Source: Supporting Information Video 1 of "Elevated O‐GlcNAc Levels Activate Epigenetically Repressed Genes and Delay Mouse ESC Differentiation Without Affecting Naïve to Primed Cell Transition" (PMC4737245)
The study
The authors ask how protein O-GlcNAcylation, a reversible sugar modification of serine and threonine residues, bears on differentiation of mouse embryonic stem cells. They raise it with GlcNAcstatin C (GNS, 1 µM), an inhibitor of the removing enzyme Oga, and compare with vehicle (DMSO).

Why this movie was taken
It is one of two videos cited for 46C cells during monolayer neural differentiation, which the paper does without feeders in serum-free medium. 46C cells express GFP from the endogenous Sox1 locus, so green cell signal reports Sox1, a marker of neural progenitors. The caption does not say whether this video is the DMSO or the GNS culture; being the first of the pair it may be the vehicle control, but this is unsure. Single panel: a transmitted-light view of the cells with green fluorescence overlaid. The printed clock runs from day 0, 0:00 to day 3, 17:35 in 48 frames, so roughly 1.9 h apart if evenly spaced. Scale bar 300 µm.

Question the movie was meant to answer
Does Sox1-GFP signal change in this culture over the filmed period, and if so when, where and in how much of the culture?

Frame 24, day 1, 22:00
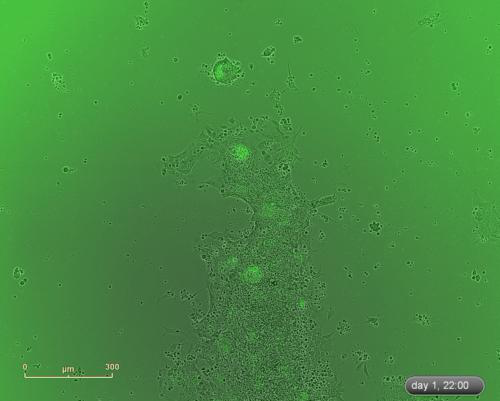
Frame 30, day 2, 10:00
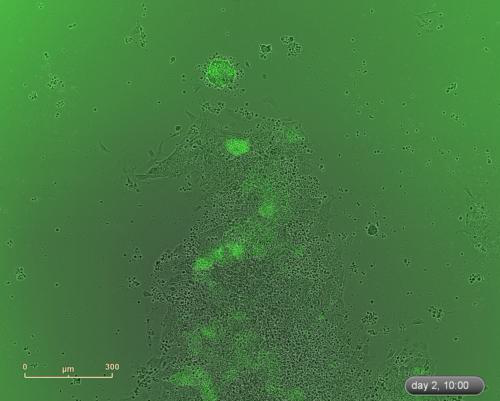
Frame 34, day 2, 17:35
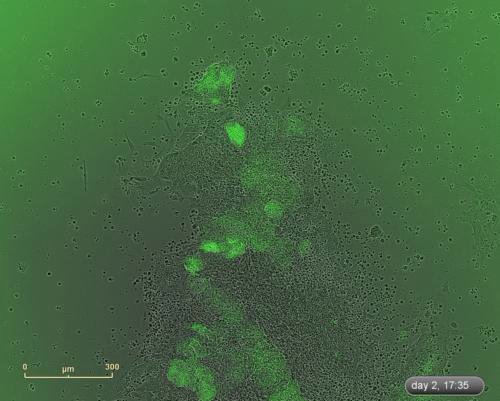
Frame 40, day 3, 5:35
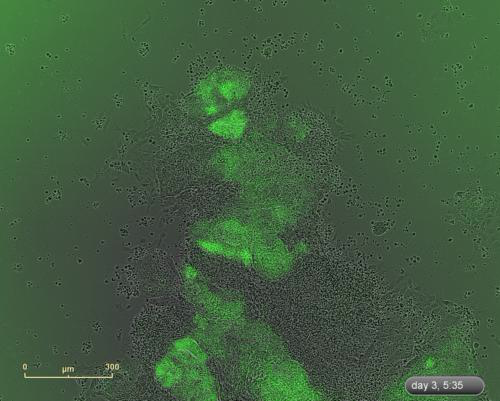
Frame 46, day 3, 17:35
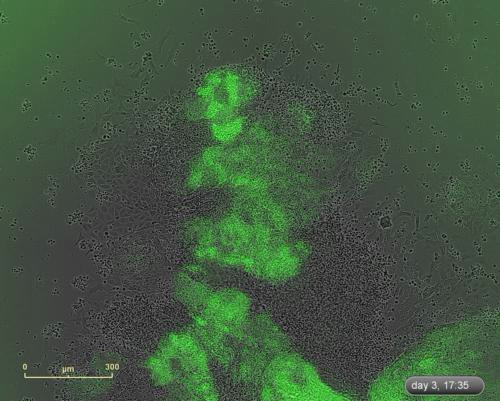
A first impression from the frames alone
A dense Sox1-negative territory persists against positive domains with sharp, convex borders. Frames: from day 2 to the end, a dense part of the sheet stays without clear Sox1-GFP while bands touching it brighten. The border sharpens, and the mid-sheet domain ends in rounded lobes bulging into the negative cells rather than in a gradient. Established: asynchronous Sox1 onset is usual in 46C monolayers, and tissues with different adhesion or edge tension can sort along smooth borders. Inference: smooth convex fronts suggest two populations with interfacial tension or mutual inhibition, not simple delay. The negative cells could be pluripotent, epiblast-like or non-neural. Cell identity and single-cell mixing are not resolved.

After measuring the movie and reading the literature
Dark patch beside glowing neural patches
In one dish of mouse stem cells turning into nerve precursors, a dense area stays without the glowing neural marker while its neighbours light up, but it is slowly encroached on and its border is neither rounder than chance nor measurably narrowing, so nothing here points to a special boundary.

What cannot be tested comes first: cell identity, lineage, adhesion and tension. The movie has no second marker, and phase speckle loses its identity between frames, so mixing or flow at the border is unreadable.

What is seen is narrower than the finding. One dense part of the lower sheet stays without visible Sox1-GFP while adjacent domains brighten. Its green value falls with the medium glow and with another negative flank, to 3 at frame 44, unclipped, while the lobe and lower domain reach 84-97. By frame 46 most of it sits on the display floor, so faint late GFP could be missed.

The territory is not a standing block. In 4 of 4 usable transects the positive side advances into it between frames 38 and 46, by about 16 to 62 µm. New positive pixels are nearly all next to earlier ones: 84-99% against 18-35% by chance. That is contiguous spread, which growth, displacement or recruitment of neighbours would all give. I could not confirm that domains grow from day-2 spots: 4 of 10 domains over both movies had one.

The border gains contrast but does not measurably narrow: 44 to 34 µm, interval of change -29 to +10, as amplitude doubles. One result speaks the other way: the bay side broadens from 16 to 37 µm over the same time and the negative-facing side does not, although few early bay-side fits were accepted and the two end alike. Rounded lobes are present, yet 0 of 9 segments are more convex than random smooth blobs and one is less. Roundness is therefore no evidence for tension or mutual inhibition.

Video 2, the only other movie, has the same kind of negative sheet beside positive patches, edges 32-52 µm wide; its negative area is testable only to frame 42. Two cultures are too few to speak for the assay, and which is DMSO is not stated.

The paper reports about 32% Sox1-GFP cells at day 3 in vehicle and 25% in GNS and shows Oct4 with Sox1-GFP in single colonies; no opened figure or supplement page shows a border. PMC3865744 already reports the cells that fail to turn on Sox1-GFP and keep E-cadherin, and PMC6173785 reports connected differentiated clusters.

I conclude: ordinary patchy neural commitment, most likely. Staining Oct4, Krt8 and E- and N-cadherin across the border, with labelled nuclei, would decide the rest.

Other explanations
(1) Interfacial tension or cadherin sorting, about 8%. Decisive tests (ablation recoil, cadherin or myosin stains, labelled cells) cannot be run here. FOR: locally rounded lobes; the negative-facing border stays put in width while the bay side broadens; Sox1-negative cells reportedly keep E-cadherin. AGAINST: 0 of 9 segments more convex than chance; no detectable narrowing.
(2) Mutual inhibition across the border, about 3%. FOR: adjacent exclusive domains. AGAINST: 4 of 4 usable transects show the positive side advancing. No direct test possible.
(3) Artefact of falling background and display floor, about 3%. FOR: clipping at frame 46 and background decay exaggerate contrast. AGAINST: unclipped and already flat up to frame 44 while neighbours rose.
(4) Pile-up or focus hiding GFP, about 3%. FOR: finer texture in negative areas (fine/coarse 6.0-6.6 against 3.4-4.6 deep inside positive ones). AGAINST: texture contrast is alike on both sides (6.4 and 6.6). Not settled.
Within the best explanation, simple delay against a diverted (undifferentiated or non-neural) state is about even: encroachment favours delay, the flat core up to frame 44 favours neither, and the movie ends too early.

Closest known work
Nearest: PMC3865744 (opened). In uniform monolayer neural differentiation 20-40% of cells fail to become Sox1-GFP+ after 4 days, about half undifferentiated and half non-neural; they keep E-cadherin and are Oct4+ or Krt8+. Same: Sox1-negative subpopulation. Differs: no filming of a border in the passages read. Left as new: only the description of one slowly shrinking territory with an edge a few cells wide, in one movie.
PMC6857587 (opened): 46C cells, cadherin switch, asynchronous differentiation in culture, proposed community effect; effect not explained by cohesiveness. Differs: no large-scale border over time.
PMC6173785 (opened): under retinoic acid, Oct4 loss propagates between differentiated cells, most in one connected cluster by 48 h. Same: contiguous spread of differentiated domains. Differs: Oct4, not Sox1.
PMC7788919 (opened): wild-type and E-cadherin-null ES cells sort in aggregates. Differs: engineered, 3D.
PMC3925315 (abstract only): cadherin-null sorting in embryoid bodies.

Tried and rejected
Phase-image motion tracking: peak 0.2 against second peak 0.16, so flow and mixing cannot be read. GFP-pattern tracking: partly circular, because templates include the edge. Hand transects: 2 of 6 facing the territory unusable. Automatic edge fits drop failed fits, so broad or irregular edges are under-represented. Curvature null: one correlation length, noisy on short segments; total turning of 2 of 9 segments fell below the null range, that is less convex. Texture: finer in negative areas, and the lower domain coarsens as it turns green, but overlay, codec and cell shape are not separable; a lead only. My earlier claim that most positive domains grow from day-2 spots was counted and dropped (4 of 10).

